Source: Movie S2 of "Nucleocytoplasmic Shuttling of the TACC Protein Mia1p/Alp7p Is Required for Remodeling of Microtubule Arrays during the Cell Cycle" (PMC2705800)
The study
The authors change a predicted nuclear export sequence in Mia1p, in living Schizosaccharomyces pombe, and test what this does to the protein's location and to microtubules during the cell cycle. Mia1p works with a partner protein, Alp14p (TOG family).

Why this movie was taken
It is the wild-type control, to be compared with a similar movie of interphase cells carrying the altered Mia1p (mia1-MutNES4). The cells are wild type, untreated, described as in interphase, and express Atb2p-GFP (GFP-tagged α-tubulin), so the bright signal reports microtubules. Single greyscale panel, no labels or printed clock. Live spinning-disk confocal imaging on agarose medium; each frame is a maximum intensity projection of 7 planes 0.6 µm apart. Images were taken every 30 s; 69 frames would be about 34 min if each frame is one time point. No scale bar is shown and the pixel size is not given.

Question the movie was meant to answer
How are interphase microtubules arranged in wild-type cells, how many bundles are there, and how do they behave over time, including near the cell ends?

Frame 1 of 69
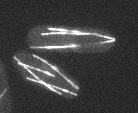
These fission yeast cells are in interphase, each holding a few long microtubule bundles aligned with its growth axis. From other work, microtubules in such bundles overlap antiparallel at the middle, where their minus ends lie near the nucleus, while plus ends grow outward, dwell briefly at the cell ends and then shrink back. This cycle centres the nucleus and delivers polarity factors such as Tea1p to the tips. Mia1p/Alp7p, with its TOG partner Alp14p, helps to organise and stabilise these arrays, so this wild-type movie sets the baseline for bundle number and plus-end behaviour against the export-sequence mutant.

The upper cell has about three bundles and the lower one about four, although crossings in the projection make the count approximate. Several bundles carry a brighter Atb2p-GFP stretch flanked by dimmer arms, as expected if more microtubules overlap there. Neither cell has a short spindle bar, which fits interphase, and the diffuse haze is probably unpolymerised tubulin. Some ends have reached a cell tip while others stop short of it. At one tip of the upper cell, the signal forms a sharp V: either one microtubule has bent back at the cortex or two bundles meet there. Growth and shrinkage cannot be judged from one frame.

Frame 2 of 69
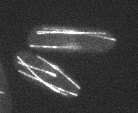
The interphase arrays are turning over at individual ends while their overall layout holds, as expected of dynamic instability. In the lower cell, one bundle grows toward a tip by roughly a seventh of the cell's length, and a neighbouring bundle lengthens toward the opposite tip. If the cell is about 10 µm long, one 30 s interval gives nearly 3 µm/min for the faster end, within the growth range reported for fission yeast. Two other ends retreat slightly, while those at the far tip barely move, so each plus end seems to switch independently. The brighter middle stretches persist, consistent with stable overlaps.

In the upper cell, one arm of the V has vanished while the other still touches the tip. A bent-back microtubule may have shrunk, or an arm of the lower bundle may have depolymerised, since that bundle has also lost sharp signal toward this tip. Its remaining blur could instead mean it moved out of focus.

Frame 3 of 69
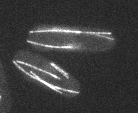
Several plus ends in the lower cell have switched to shrinkage, but depolymerisation has spared the overlap. The bundle along one side has lost both arms, each by about a fifth of the cell's length, leaving a short, thick remnant where its brighter middle lay. That is about 4 µm/min or more if the cell is 10 µm long. One arm had nearly reached the tip, but the other was well short, so tip contact cannot explain both catastrophes. Stopping at the overlap fits local rescue, which other work attributes to the CLASP Cls1p/Peg1p; this label cannot show that.

In the crossing pair, one arm has apparently shrunk back while its neighbour has grown to the cell end, curving along the side.

In the upper cell, the upper bundle grows at both ends, and the remaining V arm dims. The lower bundle now curves at the tip, probably guided by the cortex. Its sharp signal extends farther into the earlier blur, which makes focus drift more plausible there, though regrowth is possible.

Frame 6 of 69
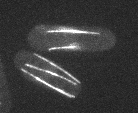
Contact with the cell ends now precedes most shrinkage, and the array cycles as expected. In the upper cell, both ends of the upper bundle reach the tips, then each loses about a sixth of the cell's length within about 30 s, leaving the brighter middle. The lower bundle's arm also leaves its tip and retreats more gradually. Before this, two separate ends lay side by side at the tip where the V had been, which favours two microtubules over one bent back.

In the lower cell, the short remnant has regrown from both ends and reached one tip, strengthening the case for rescue at or near the overlap. Its middle neighbour lingers at one tip for roughly a minute and then shrinks, while its other end grows. One microtubule of the crossing pair curls along the cortex before shortening. The pair then lies along one bright line, perhaps zippered together by antiparallel crosslinkers such as Ase1p, though superposition in projection could look similar. The apparent count falls from four to three.

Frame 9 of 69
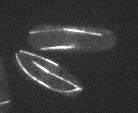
Rescue near the overlaps is now rebuilding bundles after sharp shrinkage, and the lower cell keeps three throughout. Its middle bundle loses one arm, about a quarter of the cell's length in 30 s, back to the bright overlap, then regrows after a pause while its other end dwells at the tip. The side bundle that had regrown from its remnant then leaves that same tip and loses over 40% of the cell's length in 30 s (roughly 9 µm/min for a 10 µm cell, within the shrinkage range measured in wild type, PMC4154295), again stopping near a bright stretch, while its opposite end grows to the other tip.

The third bundle, formed by the merged pair, reaches both tips and bows outward, as expected if growth against both ends compresses it, although cortical guidance could also curve it. Its thick stretch shortens, so an extra microtubule has probably depolymerised. It makes a V with the middle bundle, so separate bundles can form that shape.

In the upper cell, one end of the upper bundle shrinks and regrows while a single dim arm reaches the opposite tip.

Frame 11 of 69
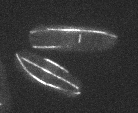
The lower cell now confirms rescue: the arm that collapsed to its overlap is growing again, while the same bundle's opposite arm leaves the other tip and loses about a third of the cell's length within 30 s. The middle bundle's regrown arm almost reaches that tip. The bowed bundle flattens near one end, where faint signal separates a short bright piece at the tip from the rest. The arm may have broken, relieving compression, or its middle may lie out of focus.

In the upper cell, the upper bundle grows to span both tips, and its brighter stretch extends along the dim arm, probably as a second microtubule growing alongside the first. The lower bundle thins and retreats from mid-cell while its other end grows.

Between them, a faint dot becomes a short microtubule lying across the cell. New nucleation, perhaps at the nuclear surface, is plausible. An early spindle is possible but less likely, because long interphase bundles persist.

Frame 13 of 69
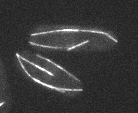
The upper cell is adding a bundle while the existing arrays cycle. Its short new microtubule grows from about a tenth to a quarter of the cell's length in a minute and swings toward the growth axis, ending beside the dim inner end of the lower bundle. Confinement by the narrow cell probably helps align it, and antiparallel crosslinking may now join the two, though contact in projection is not proof. With long bundles persisting, an early spindle looks still less likely. The upper bundle bends sharply near one tip, consistent with growth pushing against the cortex.

In the lower cell, the middle bundle's arm leaves its tip and shrinks by nearly a fifth of the cell's length per 30 s, down to its bright overlap, while its opposite end reaches the other tip. The rescued neighbour meanwhile extends both ways.

The bowed bundle's gap persists, then closes in 30 s. That favours an intact, defocused stretch over breakage, though rapid regrowth or rejoining is possible; a faint side arm shows at least two microtubules there.

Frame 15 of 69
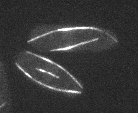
The upper cell's new microtubule has become a long bundle, either by capturing the old lower bundle's remnant or by growing outward while it vanished. The old bundle leaves its tip, losing about a fifth of the cell's length, and a gap then separates the two, so they were not firmly joined earlier. Thirty seconds later a continuous bundle has a thick bright stretch, which favours capture and crosslinking. The upper bundle's arm thins near one tip, as if one microtubule shrank while its partner stayed.

In the lower cell, the middle bundle's arm dwells at the tip, then loses about a third of the cell's length in 30 s, stopping near its bright stretch. The rescued neighbour now spans the cell and bows. The bowed bundle's end retreats or slides along the cortex, partly relaxing its bend. Its thick mid-stretch disappears while brighter stretches remain nearer both ends, so not every overlap persists; microtubules there probably shrank or slid apart.

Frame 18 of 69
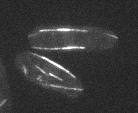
Bundles in both cells relax once their ends leave the tips, which strengthens the idea that growth against the cell ends bends them. In the lower cell, the rescued bundle bows harder for a minute while its bright stretch lengthens, probably as another microtubule grows along it. Both ends then leave the tips and it straightens. The upper cell's upper bundle also flattens as one arm loses over a fifth of the cell's length in 30 s and then regrows. Its other arm loses about a quarter in the next 30 s but leaves a faint piece at the tip, so that arm may have broken or lie partly out of focus rather than shrinking from its end.

The captured bundle grows steadily toward one tip, while its opposite arm shrinks by a fifth of the cell's length to the bright overlap and regrows, another likely rescue there.

The lower cell's middle bundle gains a hooked end, then appears as two short pieces, so a separate microtubule may have nucleated, or the bundle split. Its bowed neighbour retreats from a tip and finally appears as a tip fragment, a faint curl and a longer remnant. Breakage or buckling is possible, but movement or defocus could also interrupt it.

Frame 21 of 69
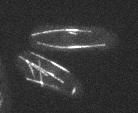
The lower cell is adding microtubules from sites on its existing array. Where the faint curl lay, a microtubule now stands crosswise on a bright point of the bowed bundle. It grows steadily past the middle bundle by about 7% of the cell's length per 30 s (roughly 1.5 µm/min for a 10 µm cell), so the curl was probably this microtubule emerging or buckled. Other work shows γ-tubulin complexes with Mto1/Mto2 nucleating along existing microtubules, though a broken, pivoting piece is possible. The parent bundle's arm meanwhile leaves its tip and shrinks toward that point, leaving a short isolated piece at the tip. The middle bundle's two pieces slide or grow alongside each other into one long bundle, which favours separate microtubules over a split.

In the upper cell, the upper bundle's arm shrinks to the overlap and regrows, another rescue, while the lower bundle grows about 2 µm/min on the same scale. A faint mid-cell dot becomes a short microtubule beside the upper overlap, repeating the earlier apparent nucleation.

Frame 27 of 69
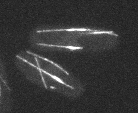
Microtubules near existing overlaps are replenishing both arrays while whole arms collapse. In the upper cell, the short microtubule beside the upper overlap grows across to the lower bundle within 30 s, tilts, then disappears as a bridge. A doubled strand along the upper bundle then suggests it swung and zippered on, though depolymerisation is possible. A faint strand near one tip later brightens beside that bundle's arm. The lower bundle's arm loses about a quarter of the cell's length in 30 s, again stopping near its overlap.

The lower cell gives the clearest rescue yet: one side bundle loses both arms in 30 s, leaving only its brightest stretch, then regrows to its former length in about 90 s. The middle bundle meets the tip fragment, which then vanishes, by merging or depolymerising. The crosswise microtubule bends, straightens and persists as its parent bundle fades to a small piece close to its end, so it outlasts most of that bundle without having clearly lost contact with it.

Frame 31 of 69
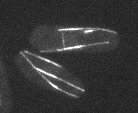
The lower cell is rebuilding its third bundle by capture. The crosswise microtubule swings toward the growth axis and lengthens to one tip, while its other end meets the parent bundle's remnant. It first joins at an angle, then forms one long bundle with a thick stretch near the junction, probably where antiparallel microtubules are now crosslinked.

The middle bundle loses one arm over about a minute while its opposite end dwells near the other tip for at least 90 s, so its two ends switch independently.

In the upper cell, the lower bundle loses about 30% of the cell's length in 30 s, then grows from both sides of its overlap by about 8% per 30 s. The upper bundle also shrinks to its bright stretch and pauses. Beside it, a dot becomes a faint, probably single microtubule reaching the lower bundle, repeating apparent nucleation near an overlap. The strand nearer the opposite tip merges with the upper bundle, but a short bright piece later separates, so zippering is incomplete or partly superposition.

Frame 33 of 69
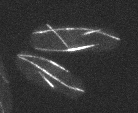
Microtubules in the upper cell are growing across the array as well as along it. The crosswise microtubule keeps one end at the lower bundle's overlap while its other end passes the upper bundle, lengthening about 8% of the cell's length per 30 s. That shifts its likely base to the lower bundle rather than the upper, and it probably crosses at another depth, since it does not zipper on. The upper bundle grows to both tips, while its bright overlap breaks into smaller patches, one of them outward, perhaps as microtubules slide apart. The lower bundle touches a tip, then loses over a fifth of the cell's length in 30 s, although its thick stretch lengthens, probably by growth of a second microtubule.

In the lower cell, the outer bundle loses both arms, again leaving a bright remnant. The central bundle simultaneously gains an arm to the shared tip, faster than its previous growth, so it may have taken over the outer bundle's arm by crosslinking; separate shrinkage and rapid growth remain possible.

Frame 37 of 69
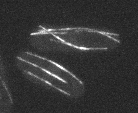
The lower bundle in the upper cell is exchanging one arm for another. Its old arm first stays near the tip, then shrinks back over about a minute while the crosswise microtubule remains attached at the overlap. Within the next 30 s that microtubule becomes the bundle's curved new arm, and the compact thick stretch thins and spreads along it. Antiparallel crosslinking and sliding, probably through Ase1p and motors, would explain this. A faint nearby strand may be the old arm's remnant.

The upper bundle comes apart into offset strands, which supports the earlier idea of sliding. One strand then extends toward a tip as a shorter piece lengthens inward beside it, so this array now holds several loosely joined microtubules.

The lower cell keeps three bundles. The outer bundle regrows both arms from its remnant, another rescue. The near bundle grows about 17% of the cell's length in 30 s, slows, touches both tips and bows, then flattens as its ends withdraw. The middle bundle's arm dwells, shrinks about 10% per 30 s, and stops near its bright stretch.

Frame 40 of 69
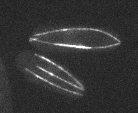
All three lower-cell bundles lose arms on the same side within 30 s, about a quarter to a third of the cell's length each, then recover. The near and outer bundles stop at brighter remnants and regrow about 15% in the next 30 s; the middle shrinks further before regrowing. This strengthens local rescue, though near-simultaneous shrinkage may be chance. Their opposite ends keep growing, and the near and middle bundles converge at one tip, forming another V from two bundles.

In the upper cell, the captured curved arm disappears within 30 s, so that exchange was brief. A dim arm later extends from the lower bundle to the tip, while its thick stretch lengthens, probably through added microtubules. Its other end grows steadily to the opposite tip. The upper bundle's loose strands resolve into one line, by zippering or loss of strands; a mid-bundle gap opens and closes within a minute, so breakage is unproven. It then bows, probably compressed against the cell end.

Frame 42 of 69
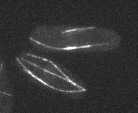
The upper cell's bowed bundle has undergone near-simultaneous catastrophe at both ends after dwelling at or close to the tips. Each arm loses about a third of the cell's length in 30 s (roughly 7 µm/min for a 10 µm cell), then one end regrows slowly while the other barely moves. One end stops by the former bright stretch, the other well beyond it, so rescue need not coincide with a visibly brighter overlap. The lower bundle leaves one tip while its opposite end stays in contact, and its thick stretch shortens by probable depolymerisation or sliding.

In the lower cell, all three bundles grow back toward the tip their arms had left. The outer one reaches it first and bows between both tips. Near the opposite tip, the near and middle bundles share a bright line that extends inward to about a quarter of the cell's length, supporting zippering, although superposition remains possible. The near bundle's overlap thins and its line kinks, with a brief gap that closes again.

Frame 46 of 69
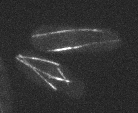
The lower cell clears one end of its array, then starts reassembling it from loose pieces. All three bundles leave the same tip within 30 s; the outer one straightens, again supporting compression, and loses about 40% of the cell's length over a minute before slowly regrowing. Their opposite ends stay at or reach the other tip, so this near-simultaneous shrinkage is confined to one end; a local cause is possible, but chance remains so.

The near bundle sheds its arm beyond the earlier kink, which was therefore probably a junction between microtubules. A short piece left there lengthens into a crosswise, hooked strand. The hook then looks like a separate microtubule that lines up with the middle bundle and forms a bright stretch, possibly another capture by crosslinking.

In the upper cell, the upper bundle regrows to one tip, while the lower loses a cortex-contacting arm in 30 s, stopping near its overlap before regrowing. Its other arm fades and reappears too quickly for ordinary growth, so defocus is likely.

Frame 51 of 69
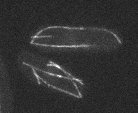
The lower cell empties the tip its bundles had occupied and refills the opposite one. The middle and outer bundles lose their arms together within 30 s, but the near bundle follows about a minute later, losing roughly a quarter of the cell's length. This staggering suggests independent catastrophes after tip contact. The crosswise microtubule grows past the middle bundle, which loses its bright stretch, so the capture I inferred was transient or superposition. A short piece beyond the outer bundle's retreated end then joins it at an angle, rebuilding an arm, while the near bundle's forked end and offset strands show several microtubules.

In the upper cell, the upper bundle loosens into separate strands and its far arm is interrupted, leaving a tip piece. That piece extends inward and the line becomes continuous about a minute later, fitting inward growth and recapture, though defocus could contribute. The bundle then bends steeply at both tips, probably compressed and guided by the cortex. The lower bundle loses its far arm but grows to the other tip.

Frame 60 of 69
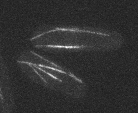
The lower cell is reorganising by capture while catastrophe and rescue continue. A short piece near one tip joins the middle bundle's end at an angle, grows across it, then swings toward the growth axis. After the near bundle sheds its arm on that side, the piece meets it and becomes continuous with its far arm, leaving a dimmer strand to diverge. Antiparallel crosslinking probably transfers the arm, though superposition is possible. Outer and middle bundles each collapse to short remnants and regrow, so the array returns from three main lines to about four. The middle then loses about a quarter of the cell's length in 30 s.

In the upper cell, both bundles lose arms down to or near bright stretches. The upper straightens, regrows to both tips with a doubled arm and bows again, supporting compression. The lower rebuilds from both sides, then loses its dim far arm in 30 s while its other end grows. A thin microtubule briefly projects from its overlap, consistent with nucleation there.

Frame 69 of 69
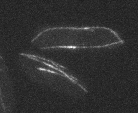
Both cells remain in interphase to the end, with catastrophes and rescues continuing and no spindle formed. In the upper cell, the upper bundle shrinks at the tip-contacting end within a minute, leaving a short remnant, then regrows to both tips over about two and a half minutes and bends steeply there, again suggesting compression and cortical guidance. The lower bundle twice fades almost completely and each time returns with a thick overlap within 30 s. Ordinary regrowth cannot rebuild it that quickly, and the upper bundle dims in the same moments while the neighbouring cell keeps its signal, so focus drift of this cell is likely, and some earlier rapid losses of its dim arms are less certain. It finally meets the upper bundle in a V at one tip.

In the lower cell, four lines become two, by zippering or depolymerisation. The near bundle then loses an arm, about a third of the cell's length in 30 s, down to its overlap, and the outer bundle follows 30 s later. The near bundle regrows beside a new strand, while the outer one converges on its far arm, probably through crosslinking.

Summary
Wild-type interphase cells keep a lasting array of long microtubule bundles while the microtubules within it turn over. Over about 34 min, arms grow along the cell axis, often reach a tip, dwell or bend, then shrink, usually back to or near a brighter Atb2p-GFP stretch that is probably an antiparallel overlap. Most then regrow, as a lower-cell bundle does after losing both arms (1–2.5 min) and another does by 13 min. The arrays are also replenished: a short transverse microtubule in the upper cell (5 min) becomes part of a long bundle by 7 min, and a crosswise microtubule in the lower cell (10–13 min) joins a remnant by 15 min, probably through crosslinking. Bundles bow when they span both tips (19.5 min) and straighten once their ends leave. Other work links this cycle to nuclear centring and Tea1p delivery, neither labelled here. No spindle forms. By 34 min the upper cell still has two main bundles, while the lower cell's bundles partly converge.

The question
The movie answers arrangement and end behaviour clearly for two cells, and bundle number only approximately. Bundles lie mostly along the growth axis (frames 1, 11, 40), with occasional crosswise microtubules (frames 11, 27). The upper cell usually has two or three bundles and the lower cell three or four, close to the 3–4 reported for wild type (PMC4154295), although zippering, crossings and projection blur the count (frames 1, 40, 69). Plus ends commonly reach the tips, dwell, sometimes curve along the cortex, then shrink (frames 3–6, 27–31, 40–42). Contact often lasts up to about 90 s, but one lower-cell bundle stays at a tip for about 3 min (frames 28–34), longer than the 0.9 ± 0.4 min reported for single ends (PMC4154295), so several microtubules may take turns there. Some ends shrink before contact. Focus drift and bleaching, which at least halves bundle brightness, make late losses of dim arms uncertain. The companion mutant movie shows one cell, mostly with one or two bundles, within the range of these two controls for lines per cross-section, but with one bundle curled round a tip for several minutes (its frames 38–47), which neither control cell does. One mutant cell cannot establish a difference.

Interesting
1. New microtubules repeatedly appear crosswise near existing bundles, then align (frames 11–15, 21–31). This suggests nucleation on the array followed by capture. I am moderately confident, since a broken piece could look similar. Imaging Mto1 or Alp4 with tubulin, and repeating in *mto1Δ* and *ase1Δ* cells, would separate nucleation from crosslinking.

2. Shrinkage often stops at bright stretches and regrowth follows (frames 3–6, 24–27), so overlaps may hold rescue factors. I am fairly confident of the association, but not of the mechanism, and one end in frame 41 stopped beyond any bright stretch. Two-colour imaging of Cls1p or Ase1p with tubulin, and conditional loss of Cls1p, would test it.

3. Several bundles sometimes leave one tip within 30 s while their other ends persist (frames 38, 43). A local catastrophe signal is possible, but chance is quite plausible, and later losses were staggered. Faster imaging of many cells, compared with shuffled event times and with tip-factor mutants such as *tea2Δ*, would decide.

